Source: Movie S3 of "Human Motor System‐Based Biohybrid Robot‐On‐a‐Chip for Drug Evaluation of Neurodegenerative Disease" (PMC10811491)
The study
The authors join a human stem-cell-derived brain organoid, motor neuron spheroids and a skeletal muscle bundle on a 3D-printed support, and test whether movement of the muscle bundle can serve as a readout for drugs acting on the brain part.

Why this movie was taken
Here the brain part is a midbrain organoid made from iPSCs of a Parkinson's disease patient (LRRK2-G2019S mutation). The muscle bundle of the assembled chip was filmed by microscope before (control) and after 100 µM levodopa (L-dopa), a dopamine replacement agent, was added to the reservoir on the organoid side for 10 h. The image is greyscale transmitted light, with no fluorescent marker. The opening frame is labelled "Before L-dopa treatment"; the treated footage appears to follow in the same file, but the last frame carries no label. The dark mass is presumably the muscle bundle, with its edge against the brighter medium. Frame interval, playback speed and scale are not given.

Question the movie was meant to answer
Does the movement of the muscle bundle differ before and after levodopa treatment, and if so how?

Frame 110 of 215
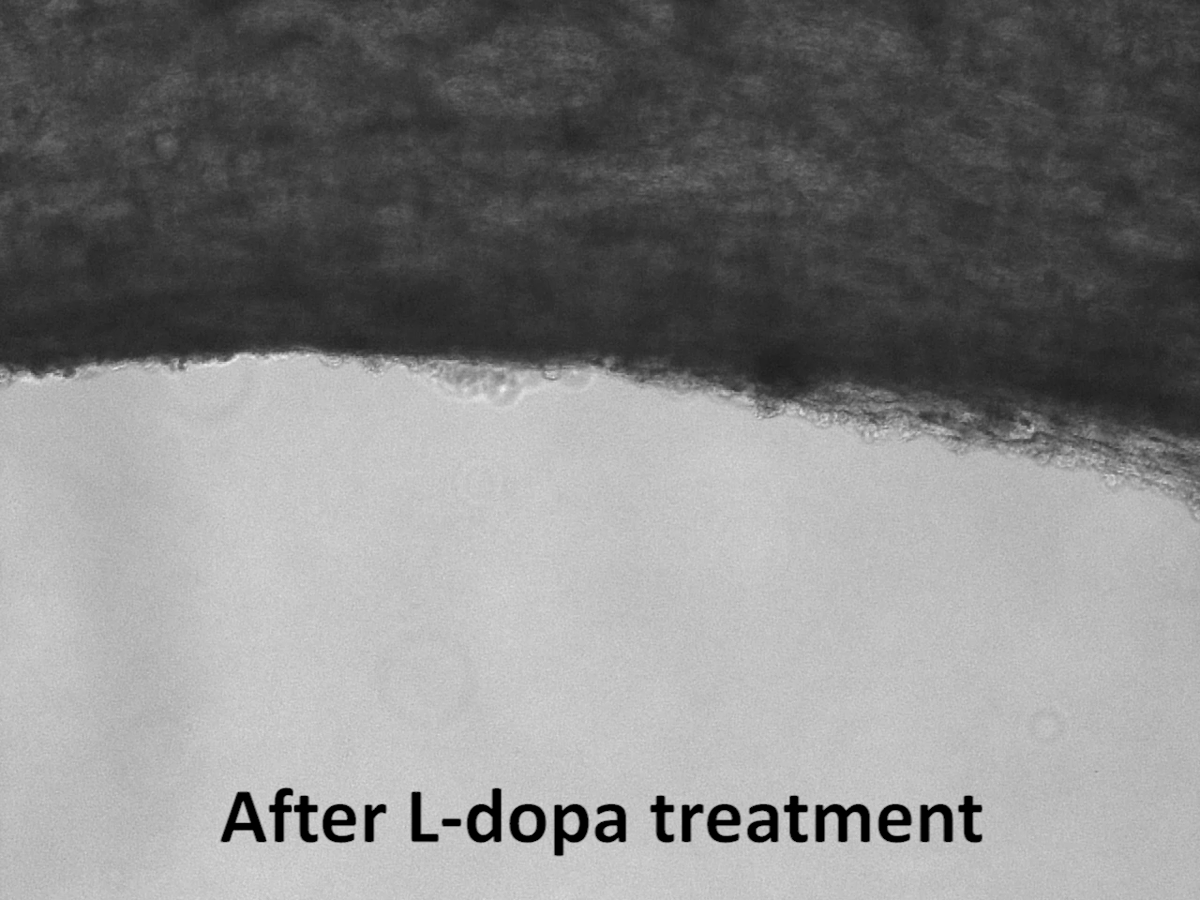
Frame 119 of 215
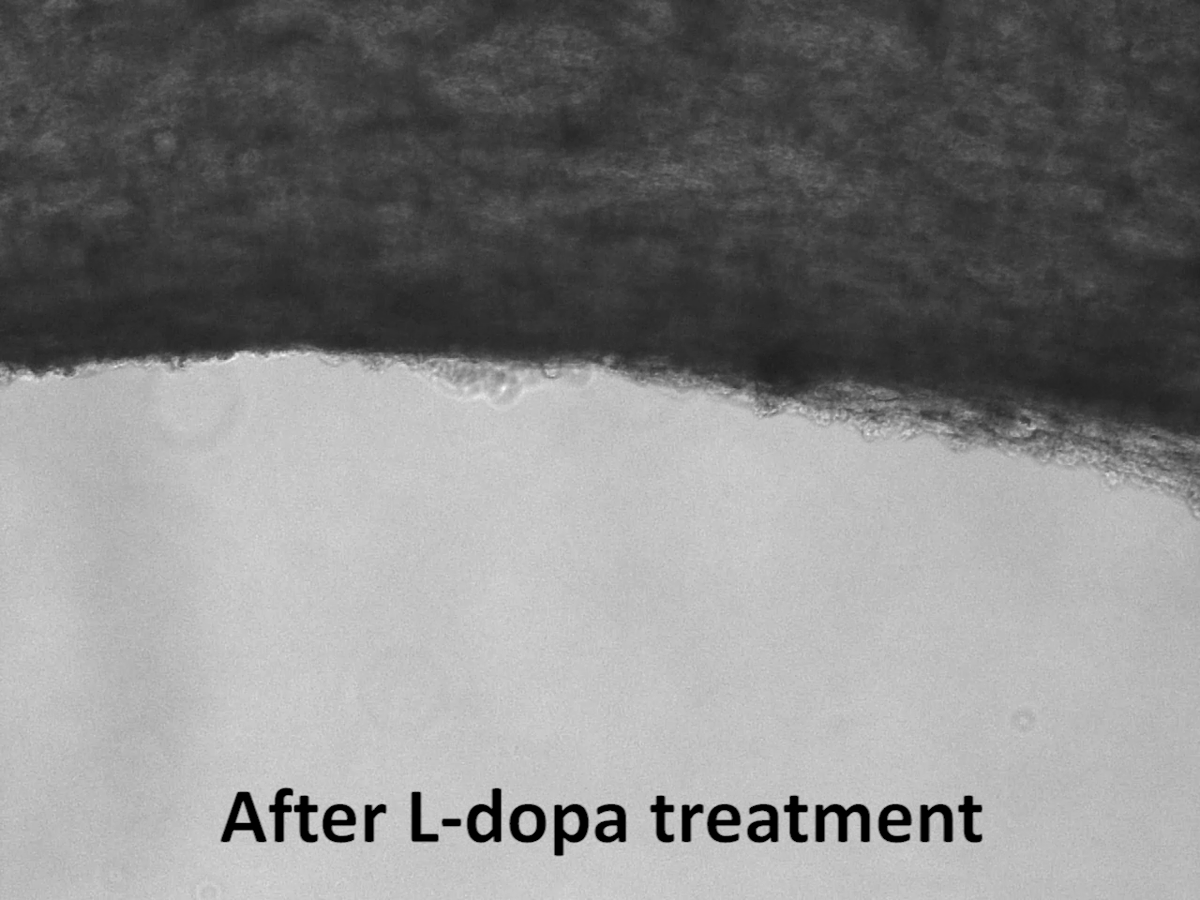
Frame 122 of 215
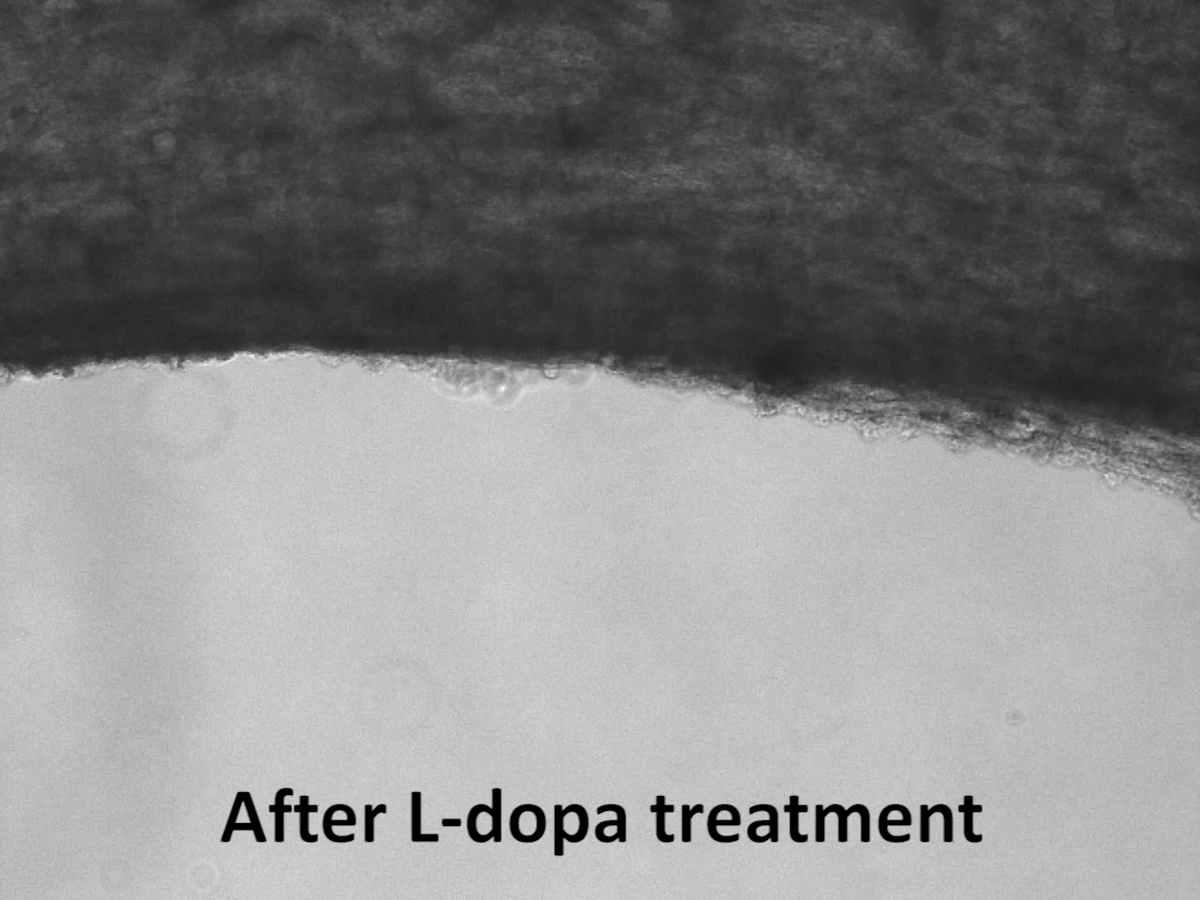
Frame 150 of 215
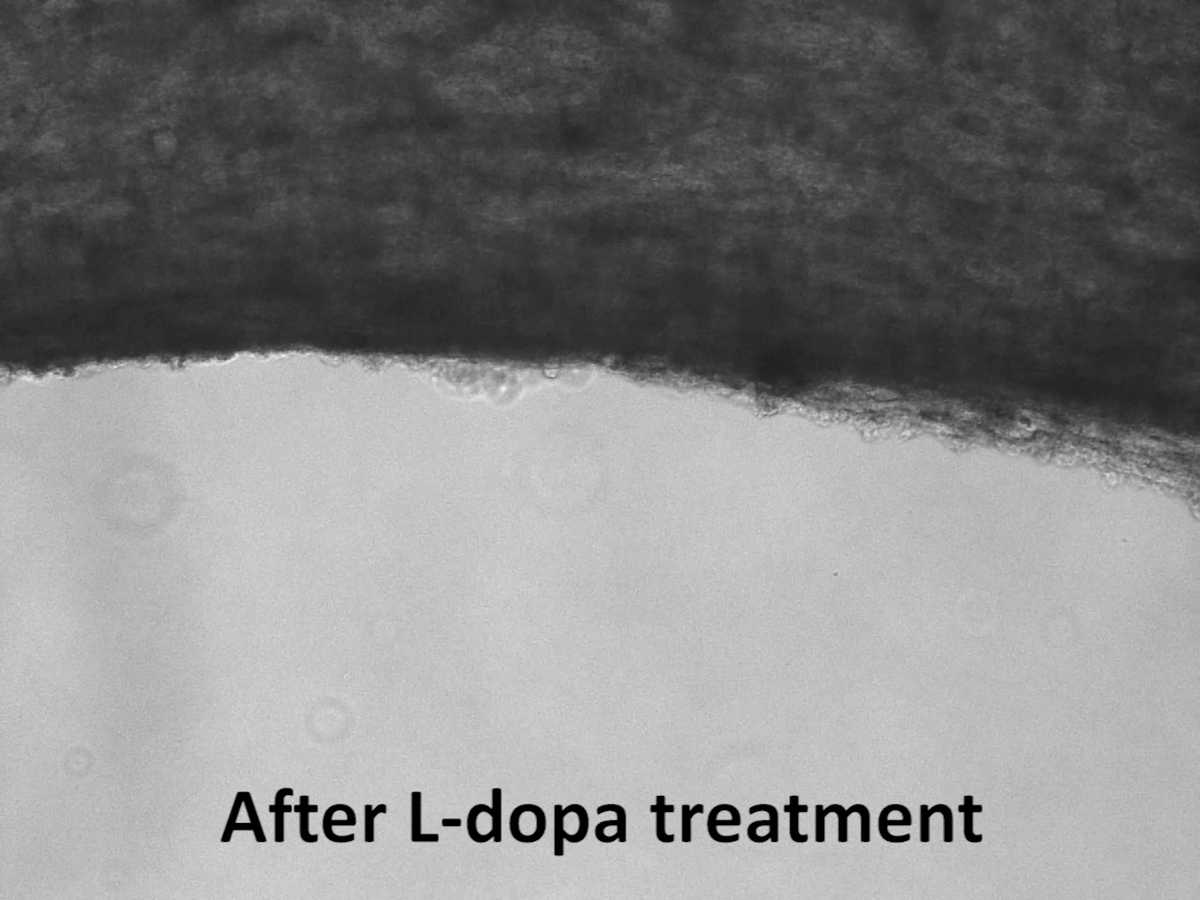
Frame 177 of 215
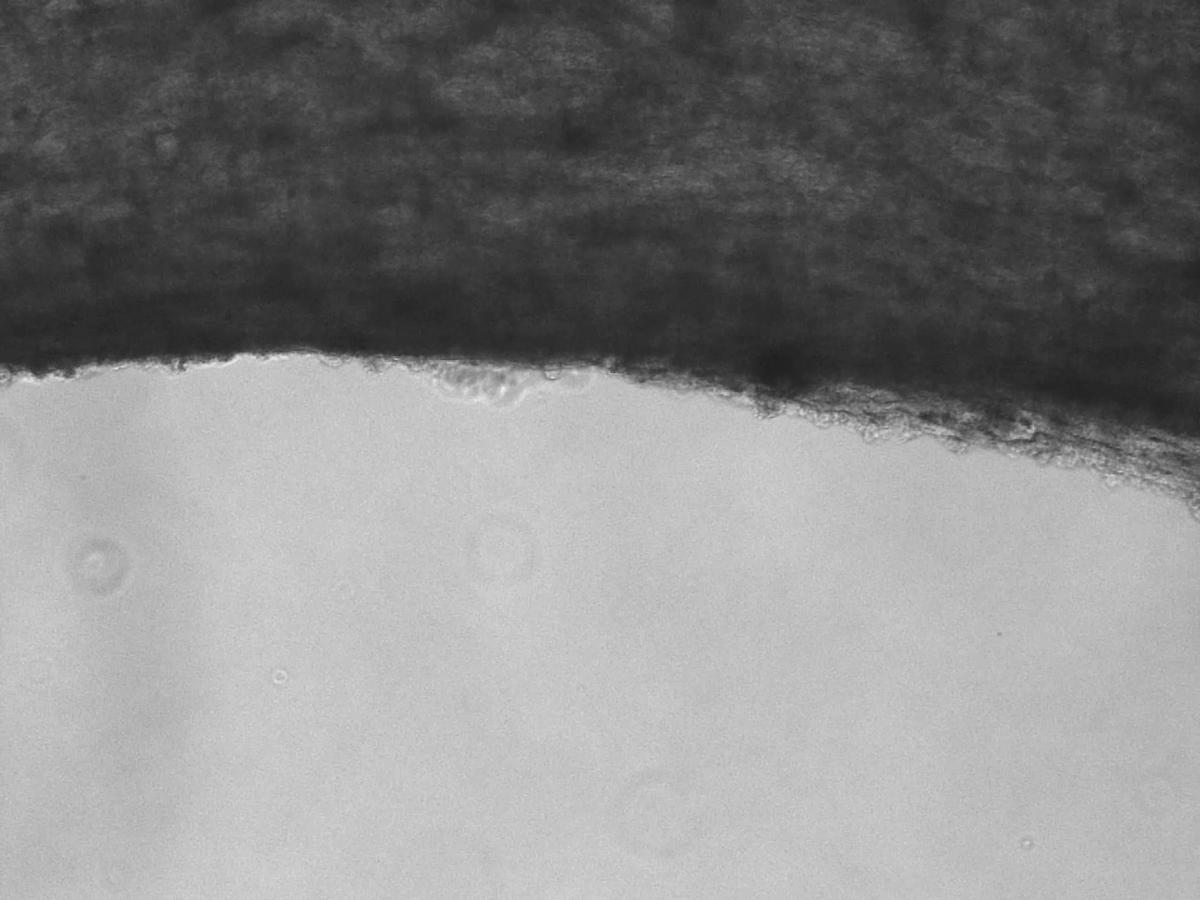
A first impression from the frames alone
The bundle goes from visible rest to a clock-like beat, rather than to more or larger irregular twitches. Seen: no pull-and-release cycle in frames 1-109. After levodopa, displacements were noted near frames 115, 121, 128, 134, 141, 148, 154, 160, 168, 174, 182, 188, 194, 202, 209 and 215. These fit one spacing of about 6.7 frames to within roughly one or two frames, with no skipped beat. Knowledge: dopamine usually modulates the gain or probability of motor output, so a graded or irregular increase would be the simple expectation. Inference: a near-fixed period suggests that one pacemaker was switched on or newly coupled to most myotubes. It could be a motor neuron network burst generator, an intrinsic muscle pacemaker, or an external pacing source not mentioned in the background. The regularity is a stronger clue to mechanism than the increase itself.

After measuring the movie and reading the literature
Muscle beats like a clock after levodopa
In the one levodopa-treated clip, the lab-grown muscle makes 16 twitches in a row at a nearly constant pace (about 1.5 per second if the file plays in real time), while the one untreated clip shows only small irregular shifts; the paper plots such beats but reports only their size, and whether levodopa sets the pace is untested.

In the single treated clip the muscle bundle beats regularly. Tracking tissue patches over 71 distinct frames gives 16 twitches, and 15 of 15 intervals are 6-8 file frames. A perfect clock sampled at those frame times would look almost as uneven; jitter much above 10% would look more so. The tissue itself moves: patches shift by graded amounts, the margin moves 10-11 px at the larger beats, and drifting particles do not jump with it. Six of the 16 twitches are small, and period folding is only modest, weaker still when distinct frames are counted.

The first reader's contrast needs correcting. The untreated bundle shifts by up to 2.5 px, irregularly and almost rigidly, through passive pull or shake. It carries no 6.7-frame clock, although the test recovered an artificial 2 px clock in 30 of 30 trials. Treated twitches are also about six times larger, so both size and timing change.

The paper reports only displacement, yet Fig. 6d contains the rhythm: 22 peaks read by eye fit a 0.673 s clock. If it is the same rhythm, the file plays near real time and the beat is near 1.5 Hz. But about 43 beats would fit in that trace, and two gaps span about six and eight beats. Sparse sampling could hide single brief twitches, hardly such runs, so the beat probably pauses or weakens within 30 s. Steady beating is claimed only for the clip.

What sets the pace is untested. Levodopa-treated patient organoids, recorded separately, fired about 50 irregular spikes per minute, a poor match to about 90 even beats; the paper's own firing rates disagree between figures, so this is weak evidence. Motor neurons or the muscle itself are likelier sources, because similar tissues do this: some C2C12 strips with motor neurons contract rhythmically without drug, and C2C12 muscle on rat spinal cord becomes regular at about 1.5 Hz under glutamate.

Nor is levodopa shown to be the cause. There is one clip before and one after, in a different view, 10 h apart, and no vehicle control in the passages read. The force trace under levodopa looks irregular, and glutamate on the cerebral chip gave bigger but not clock-like movement (0 of 1 other movies). Longer vehicle-controlled recordings, then junction block and TTX, would separate nerve from muscle.

Verdict: a real, unremarked rhythm in one clip, visible in the published plot, and a new instance of known behaviour of innervated C2C12 muscle.

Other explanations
Onset unrelated to the drug (spontaneous or intermittent rhythm, maturation, medium change, other field): about 0.5. For: 10 h gap, changed view and brightness, short clips, long gaps in Fig. 6d, irregular force trace in Fig. S13c. Against: Fig. 6d plots a quiet 30 s control. Not testable here.
Levodopa raises organoid drive until motor neurons burst regularly (authors' route): about 0.3. For: before/after contrast; TTX cut movement in the cerebral chip. Against: no such test in the PD chip.
Direct action of levodopa or its dopamine product on motor neurons or muscle: about 0.15; no test.
External pacing: about 0.05. For: regularity. Against: none described; authors contrast their method with electrical or optical stimulation; long gaps in Fig. 6d.
Measurement rivals, separate from the above: stage shake in the treated clip about 0.02, still open for the small before shifts; aliasing of a faster beat about 0.05, since movie and figure have different sampling yet agree if the file is near 10 frames per second, a rate not given.

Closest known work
NEAREST: PMC7190368 (opened): rat spinal cord on C2C12 muscle. Glutamate made contractions regular at about 1.5-1.6 Hz and cut frequency variance to 10.67% of baseline. Same: chemically treated, regular beat at nearly this rate in the same muscle line. Differs: baseline about 2 Hz rather than small shifts, real spinal cord, glutamate.
PMC7064368 (opened): 48 of 88 C2C12 strips with stem-cell motor neurons contracted spontaneously; some strips were rhythmic, without drug.
PMC7599749 (opened): human myotubes with rat cord explants, synchronous, about 1.2 Hz, stopped by acetylcholine receptor block.
PMC7411013 (opened): C2C12 without neurons contracts strongly and spontaneously.
PMC4133733 (opened): dopamine with excitatory amino acids supports rhythmic spinal output in newborn rat.
PMC12499486 (opened): follow-up type chip; passages read give no beat rhythm.
LEFT AS NEW: only that such a beat appears in one levodopa-treated PD-organoid chip and goes unremarked.

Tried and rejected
Global phase correlation gave the first trace; patch correlation replaced it. One script failed on a library argument. Pulse-clock fit explained only 41% of variance, since sampled heights vary. Hidden clock before levodopa: none, with injected positive controls. Stage motion and looped footage rejected for the treated clip. My earlier idea that sampling explains all gaps in Fig. 6d is withdrawn: it may explain single missing beats but hardly gaps of six or eight. A search for levodopa or dopamine driving muscle in an organoid chip returned only the source and a follow-up without it.

